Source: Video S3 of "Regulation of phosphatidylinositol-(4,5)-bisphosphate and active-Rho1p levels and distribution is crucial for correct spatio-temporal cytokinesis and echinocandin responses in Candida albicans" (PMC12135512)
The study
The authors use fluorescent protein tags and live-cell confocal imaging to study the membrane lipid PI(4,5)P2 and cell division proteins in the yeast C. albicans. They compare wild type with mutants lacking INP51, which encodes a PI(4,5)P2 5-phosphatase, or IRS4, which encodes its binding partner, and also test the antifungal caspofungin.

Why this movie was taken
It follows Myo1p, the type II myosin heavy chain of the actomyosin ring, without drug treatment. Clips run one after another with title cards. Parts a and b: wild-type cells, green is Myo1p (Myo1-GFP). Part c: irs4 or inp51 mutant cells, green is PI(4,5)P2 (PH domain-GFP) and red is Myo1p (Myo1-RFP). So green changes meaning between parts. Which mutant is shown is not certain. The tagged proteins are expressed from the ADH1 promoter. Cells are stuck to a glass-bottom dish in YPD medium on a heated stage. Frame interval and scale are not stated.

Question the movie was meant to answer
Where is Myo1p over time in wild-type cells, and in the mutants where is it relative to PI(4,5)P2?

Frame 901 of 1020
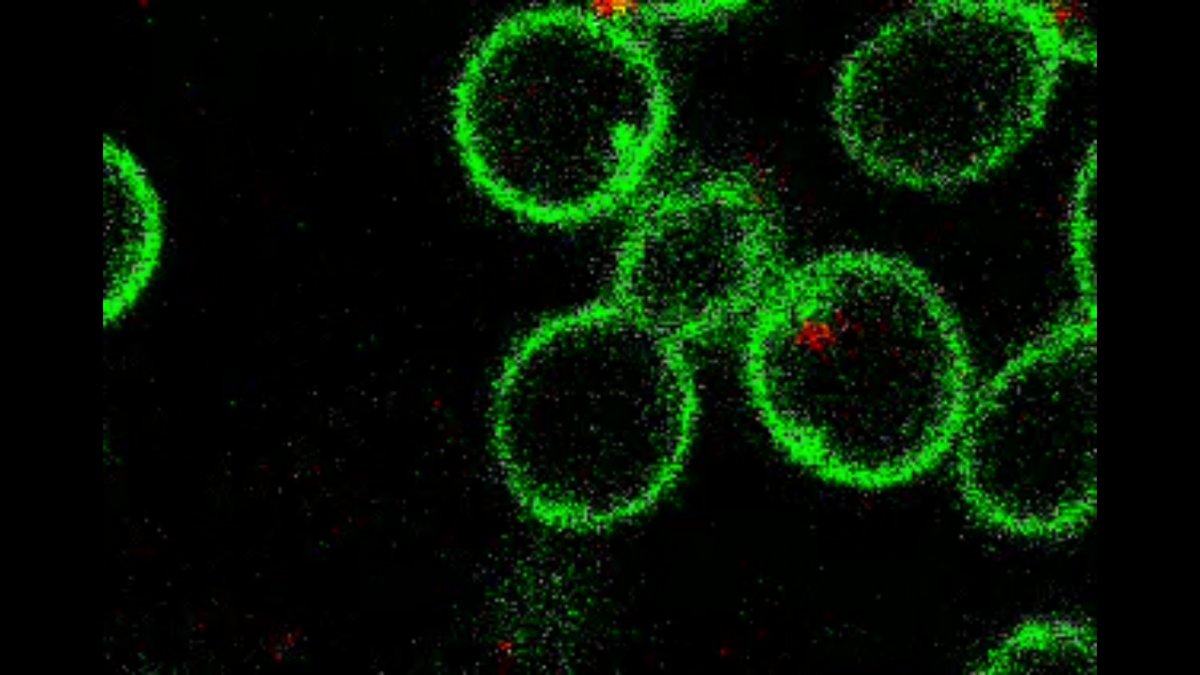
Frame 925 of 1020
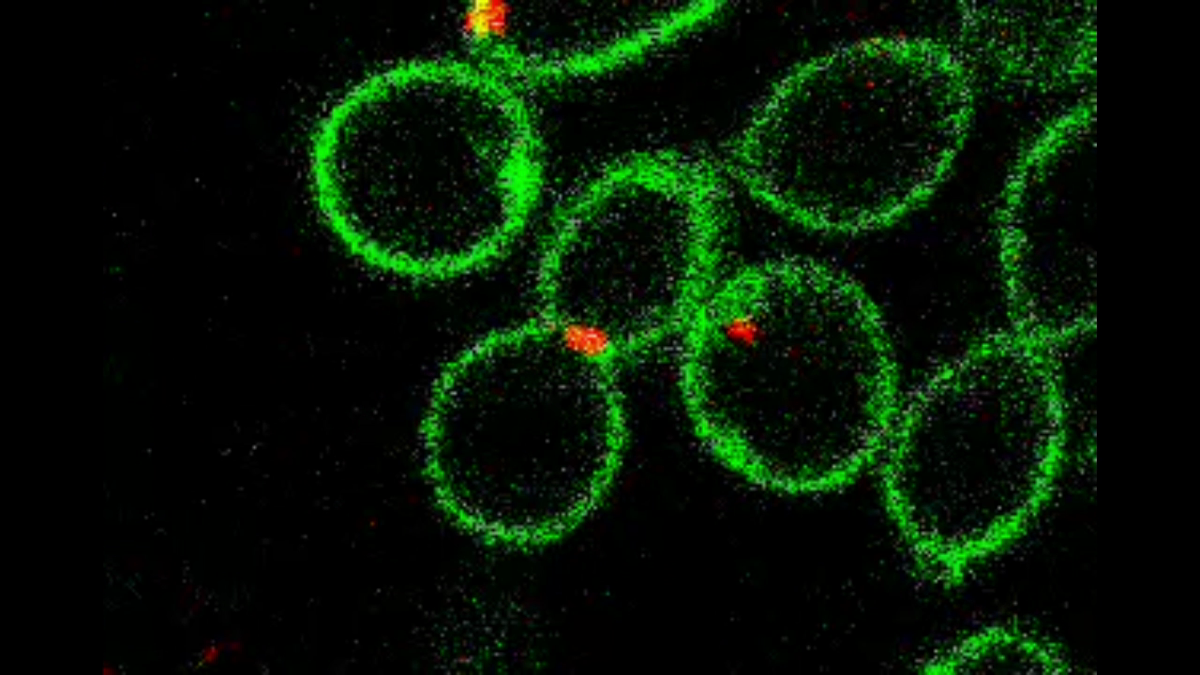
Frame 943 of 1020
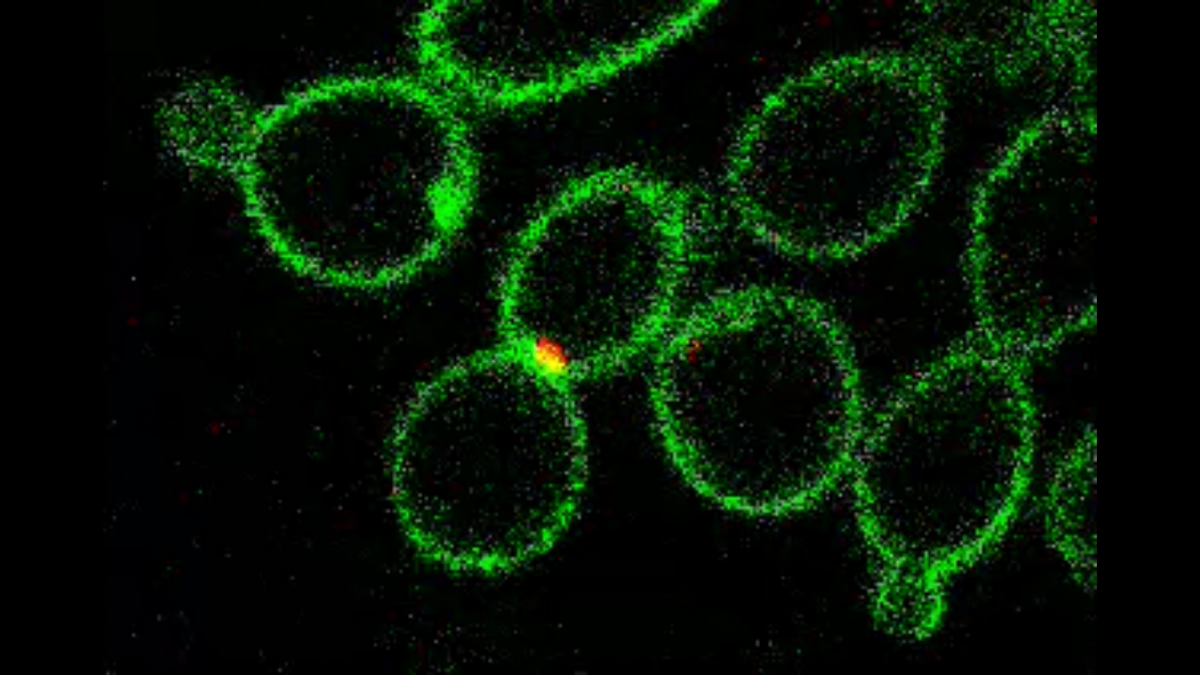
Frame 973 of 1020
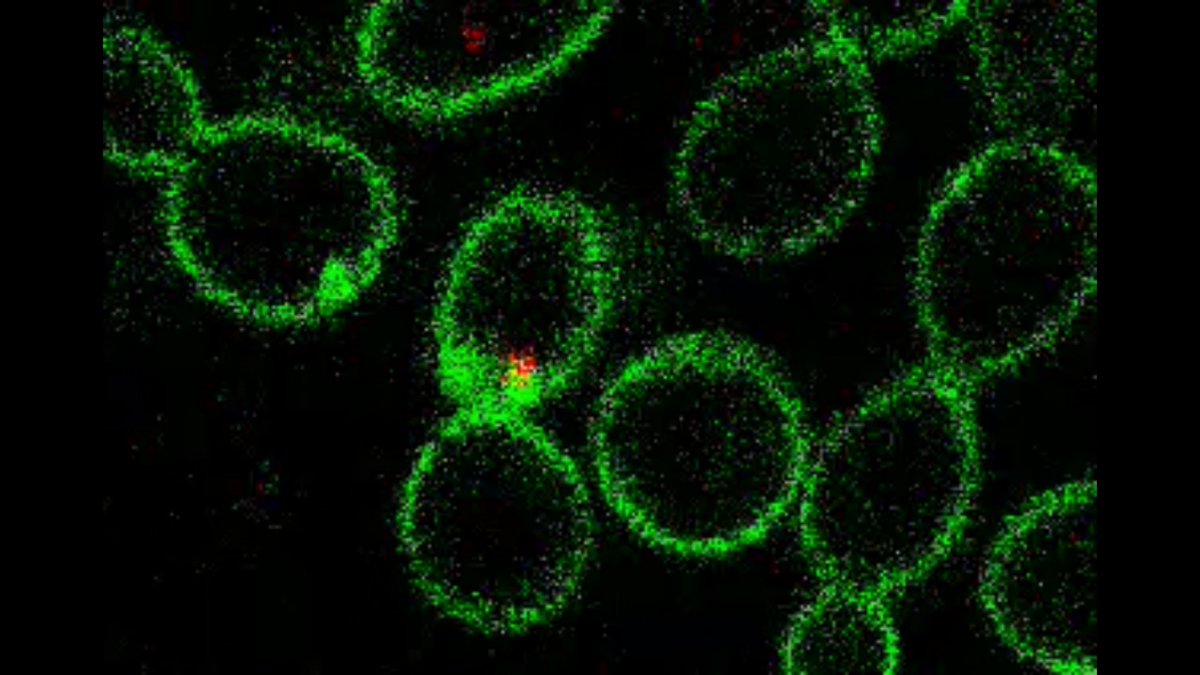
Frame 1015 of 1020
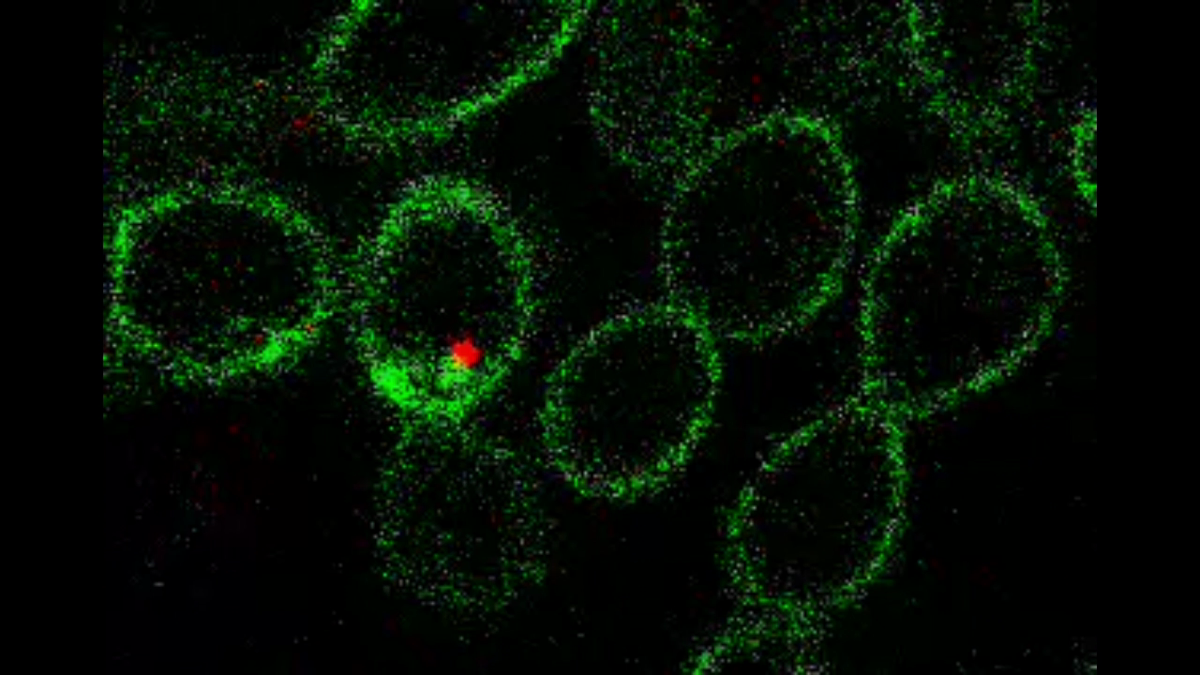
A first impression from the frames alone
The persistent PI(4,5)P2 patch may be the remnant of an earlier division site. The upper cell keeps one inward-pointing or thick lipid patch from 899 to 1015. Its hazy bud at 943 appears roughly opposite the patch, as expected if the patch were a birth-site pole and budding were distal. The nearby daughter develops a similar inward deposit at its former neck during division (957-986). Together these suggest deposits are made at septation and persist because PI(4,5)P2 clearance is impaired (inference). The origin of the older patch was not seen.

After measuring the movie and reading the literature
Lipid clump may mark an old division site
In one mutant yeast cell a clump of the membrane lipid PI(4,5)P2 stays in place while the cell buds from roughly the opposite side, which fits the authors' published view that such clumps are left over from imperfect division, but this cell's own division was not seen.

What cannot be tested comes first. This clip has no scar or septin marker, the upper cell's own division happened before the patch came clearly into view, and no untreated wild-type lipid movie was available. Origin and cause are therefore inference.

In C. albicans lacking the PI(4,5)P2 5-phosphatase Inp51p or its partner Irs4p, the membrane lipid forms inward-pointing patches. The first reader proposed that the patch in the upper cell of Video S3c marks an earlier division site.

The observation holds in that one cell. The clip has 27 time points. The patch was found at 23 of 23 from frame 885 on, 4.3-14.2 robust SD above the cell's inner background. It flattens near 921 and is thick again by 945. A hazy bud appears 173-195 degrees away. Between 945 and 981 patch and bud shift in the same direction, but by 42 and 24 degrees, so the cell partly turned and the patch was not shown to be rigidly anchored. A random bud would lie within 20 degrees of opposite about 11% of the time. The nearby daughter builds up lipid on its side of the neck beside Myo1p, while the older patch holds no bright Myo1p focus.

Better evidence is one daughter in Video S1a, where septin marks the neck. It gains a dot at its neck at frame 805, keeps it near that pole through 889, loses it from the focal plane at 895-907, and shows it again at 913. It buds 168-188 degrees away; the earliest of these angles are blurred by hazy neighbours. At the 3 minute steps given for Fig 1, 805-913 is about 54 minutes (inference: the video has no clock).

This is not a rule. Among three cells in which a patch and a later bud could both be placed, the bud was opposite in two (S3c, S1a) and at the patch itself in one (S1b). In S2a a patch grows on the flank of a swollen cell with no visible neck, and Fig 4 shows cells with two patches. In drug-treated wild type a neck patch fades.

The source paper already states the main idea: 94 of 112 patches appeared near the division site, and they are called 'remnants of imperfect cytokinesis'. Its Fig 3, for this movie, is static. Budding opposite the birth scar is normal in diploid budding yeast, and C. albicans controls are described as bipolar. What is left is a small extension, persistence into the next budding in one daughter seen from birth, and the authors' earlier papers on these patches could not be checked.

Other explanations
(a) Patch made away from any division site: about 22%. For: 18 of 112 scored patches; S2a flank patch from about frame 317; cells with two patches in Fig 4, though two scars would also give two. Against: opposite bud, S1a history.
(b) Remnant of the cell's own earlier budding, or an abandoned bud site: about 15% (part of the 60% above). For: S1b, a crescent at 1090-1102 where a bud emerges by 1114. Against: this cell buds opposite.
(c) Contact-induced thickening or membrane overlap with the neighbouring bud: about 10%. For: the patch first faces that bud, and it does not turn rigidly with the cell's own bud. Against: it bulges inward and persists after moving away from the neighbour.
(d) Saturation, bleaching or focus artefact: under 3% for existence of the patch. Focus may explain the dip at 921.
(e) Chance for the opposite bud: a random bud lies within 20 degrees of opposite about 11% of the time in flat projection, so one cell is weak evidence.

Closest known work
PMC12135512 (opened): nearest. Same conclusion, that patches are remnants of cytokinesis, with appearance counts. Left as new: persistence into the next budding and position opposite the bud, in 1 daughter seen from birth and 1 cell of unseen origin.
PMC3577668 (opened, passages): almost all wild-type diploid S. cerevisiae daughters bud opposite the birth scar. Same geometry; no PI(4,5)P2 deposits in the passages read.
PMC4881018 (opened, passages): bipolar budding in C. albicans controls, random on SEC15 shut-off.
PMC3582507 (abstract only): Gps1, a bud-neck cue linking cytokinesis to the next polarity site in S. cerevisiae.
PMC3475658 (abstract only): abnormal persistence of cytokinesis factors at new ends in S. pombe fic1 mutants.
The authors' earlier papers on these patches (source refs 7-10) were not returned by the searches and not read, so they may already contain this.

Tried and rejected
Contact-site origin: disfavoured, not excluded; the patch moves away from the neighbour, but patch and bud shift unequally. Bleaching or focus as the cause of persistence: rejected, the patch stays above the cell's own background. Bright Myo1p focus in the old patch: not found. A neck joining the upper cell to the elongated cell above it: they touch and then separate with no continuous neck visible, but one in another plane cannot be excluded. First S1a script failed and was rerun: no fit at 811; before 841 the exterior peak at 120-132 degrees is a neighbour, not the bud; hazy neighbours also lie left of the daughter until about 859, so early bud angles are uncertain; the dot was missing from the focal plane at 895-907. All 40 calls are used, so no further test could be run after the check.

